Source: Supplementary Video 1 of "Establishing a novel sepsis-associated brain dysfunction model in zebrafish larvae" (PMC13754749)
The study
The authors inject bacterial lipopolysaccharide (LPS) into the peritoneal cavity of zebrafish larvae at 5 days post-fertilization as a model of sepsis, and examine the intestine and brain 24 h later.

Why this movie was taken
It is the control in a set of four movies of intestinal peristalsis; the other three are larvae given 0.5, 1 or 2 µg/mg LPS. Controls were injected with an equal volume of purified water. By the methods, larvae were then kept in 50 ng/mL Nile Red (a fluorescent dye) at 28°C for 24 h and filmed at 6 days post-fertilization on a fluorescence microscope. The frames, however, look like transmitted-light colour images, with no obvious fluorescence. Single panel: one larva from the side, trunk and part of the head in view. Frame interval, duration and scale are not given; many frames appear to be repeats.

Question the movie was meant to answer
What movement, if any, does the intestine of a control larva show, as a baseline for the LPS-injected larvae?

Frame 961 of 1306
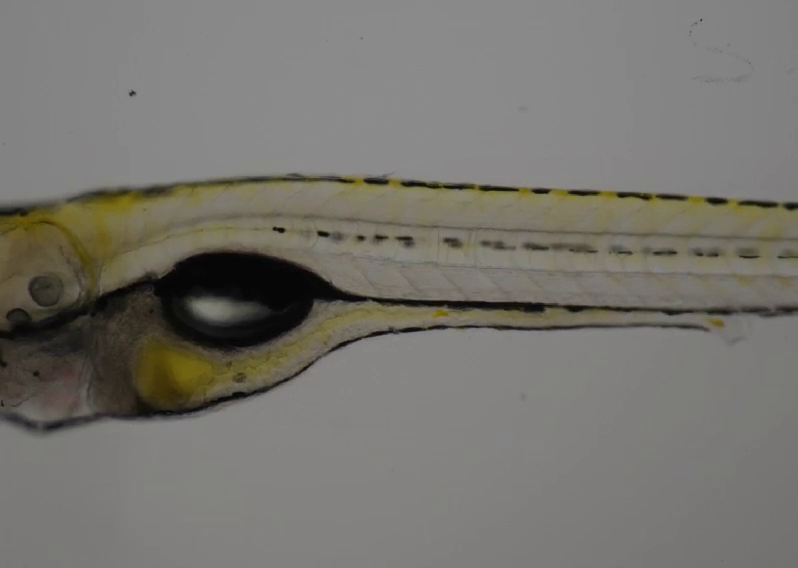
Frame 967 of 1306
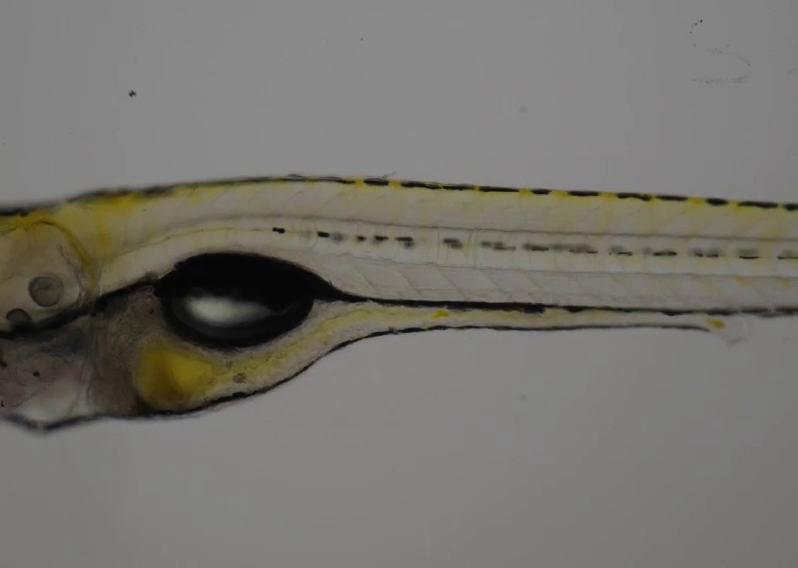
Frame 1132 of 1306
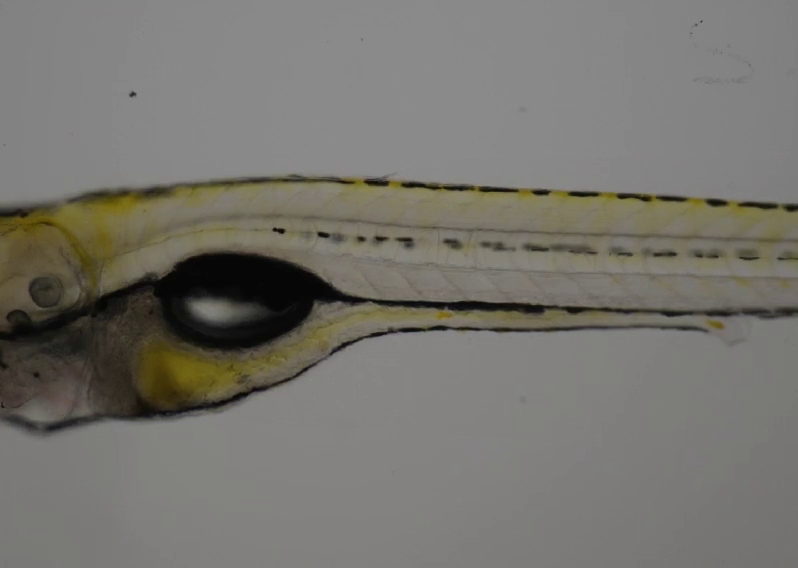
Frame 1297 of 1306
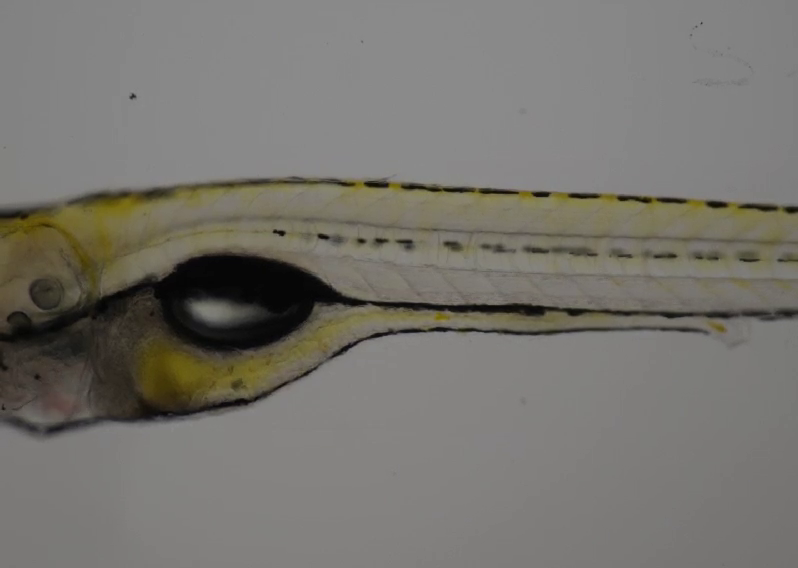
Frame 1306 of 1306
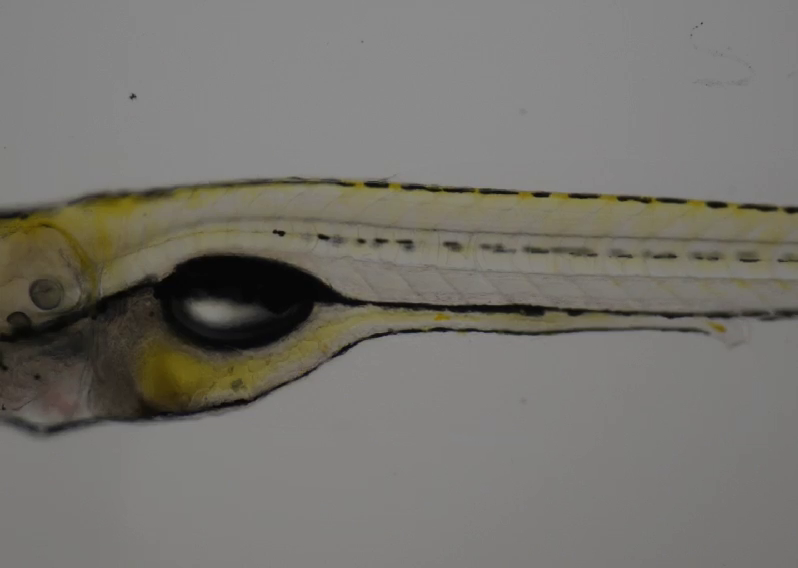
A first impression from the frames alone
The fourth headward wave is followed by a ballooning pulse that leaves the rear bulb more filled than before. Seen: the first three waves are shallow indentations that thin the tint around the clump, and the wall then returns to about its earlier outline. After the fourth, the wall pinches to a waist at the clump around 1194. The bulb behind it balloons by more than 6 pixels by the earlier measurement, and the swelling passes headward. From 1231 to 1306 strong tint lies around and behind the clump. Inference: this may be a retrograde bolus from the midgut, not another ring of the same kind. It could also be contents already in the rear bulb, trapped between a strong ring ahead and a new ring behind. If real, a control gut has two modes, shallow mixing ripples and an occasional refilling pulse. A short clip could miss the rare mode, which would distort a comparison with LPS larvae.

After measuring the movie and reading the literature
Front-gut contents probably slosh backward behind a ring
In one control fish larva the last of four headward gut squeezes is followed by an unusually large bulge, and most of the yellow tint gained there matches a loss from the front of the same gut chamber rather than from further down the gut.

What cannot be tested comes first. No particle could be followed across the rings, colourless fluid leaves no trace, there is one control larva, and the movie ends during the event. Flow direction is therefore inferred from where the yellow tint is lost and gained.

The larval gut's front chamber, the intestinal bulb, is squeezed in this movie by four rings that travel toward the head. The first reader saw a large swelling after the fourth and suggested a bolus pushed up from the midgut. The swelling is real: with the swim bladder as reference and body rotation removed, the belly wall bulges 7.4 px, against at most 2.8 px after the other three rings. The bladder's lower edge stays put, so body roll is not the main cause. The crest moves headward from frame 1210 to 1294 and is already subsiding where it began. Lasting filling cannot be claimed: wall height and tint per pixel had dropped by the last frame, although summed rear tint was still high.

Across the event the rear bulb gained 449±36 units of optical density, the front lost 655±68, and the midgut changed by -43±24. Four ways of measuring tint give a front loss of 75% to 146% of the rear gain and a midgut loss of about 10%. Front and rear mirror each other (-0.89 to -0.96); the midgut follows only weakly (-0.26 to -0.44). A midgut swelling did come earlier, but it moved tailward. The likeliest reading, about 75%, is that contents slip backward past the ring and collect behind it, which is mixing.

Several results count against that reading. The exchange fits 3 of 4 rings: at ring 3 the rear gained from both neighbours and the front did not lose. Whether the bulb as a whole gains or loses tint depends on the measure. Front-midgut area shrank by about 100 px2 while the bulb outline grew by 400 px2, so some pale inflow is possible. The wall bulge is an outlier, but its tint gain is not (406, against 394, 302 and 284), so a separate mode is not needed.

Headward crests occur in 3 of 3 LPS movies, none near 7.4 px; without a second control nothing follows about LPS. The source paper reports only enhanced peristalsis and reduced Nile Red in the passages read; no figure could be opened. Headward bulb waves and their mixing role are known. What is left is one large stroke in one fish.

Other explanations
1. Retrograde bolus of tinted midgut contents as the main source. Against: midgut tint loss is about 10% of the rear gain under all four measures, and the earlier midgut swelling moved tailward (peak x=310 at 808, 325 at 856, 340 at 916, 355 at 1018, 370 at 1060). For: that small midgut loss (-43±24) has the right sign; front-midgut area fell 104 px2 while the bulb wall area rose 400 px2; linear yellow leaves 25% of the gain unaccounted for. A partial contribution, especially of pale fluid, is not excluded. About 15% that midgut inflow is a major source of the volume.
2. Contents trapped between ring four and a fifth ring: compatible with the best explanation. A shallow dip at x=220-230 behind the crest at the end suggests a fifth ring, but the movie stops too soon.
3. Body roll, drift or focus: rejected as main cause.
4. A separate rare 'refilling mode': the wall crest is an outlier (1 of 4), but its tint gain is not (406 against 394, 302 and 284), and it travels headward like the others. One event cannot establish a mode. About 8%.

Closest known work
Nearest, PMC11611181 (opened, passages): in 7 dpf controls the front intestine shows predominantly retrograde propagations with sporadic anterograde ones, the middle only anterograde, read as normal mixing. Same: headward waves in the bulb, tailward in the midgut. Left over here: a tint budget in one larva and one outsized wall crest; neither appears in the passages read.
PMC7859111 (opened): review citing Holmberg 2003; waves spread both ways from the mid intestine and anterior retrograde ones may mix food. Same explanation.
PMC8821699 (opened): calcium waves ascending and descending from the oral side of a bolus; fed larvae, muscle signal.
PMC6357389 (opened): wild-type beads pass without sloshing; shank3 mutants are delayed at the bulb transition. Differs: beads and transit.
PMC10998401 (opened): only cites Kikuchi 2020 on anterograde and retrograde peristalsis, likely closest, not opened.
PMC13248669 (opened): none of the searched words found.

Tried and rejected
Full-stack registration ran out of memory and a four-movie run gave no output; redone on crops. An uncorrected linear yellow sum showed bulb total rising about 4%; I first dismissed this as vanishing with optical density, but the re-run shows the sign depends on the measure, so whole-bulb conservation is not claimed. My earlier statement that the same exchange followed all earlier rings was too wide: with windows set from trough to crest it holds for rings 1, 2 and 4, not 3. Texture kymographs gave no trackable particles. Threshold dropouts in Video2 and pigment jumps in Video4 were avoided. No physical speeds: frame rate and scale are unknown.

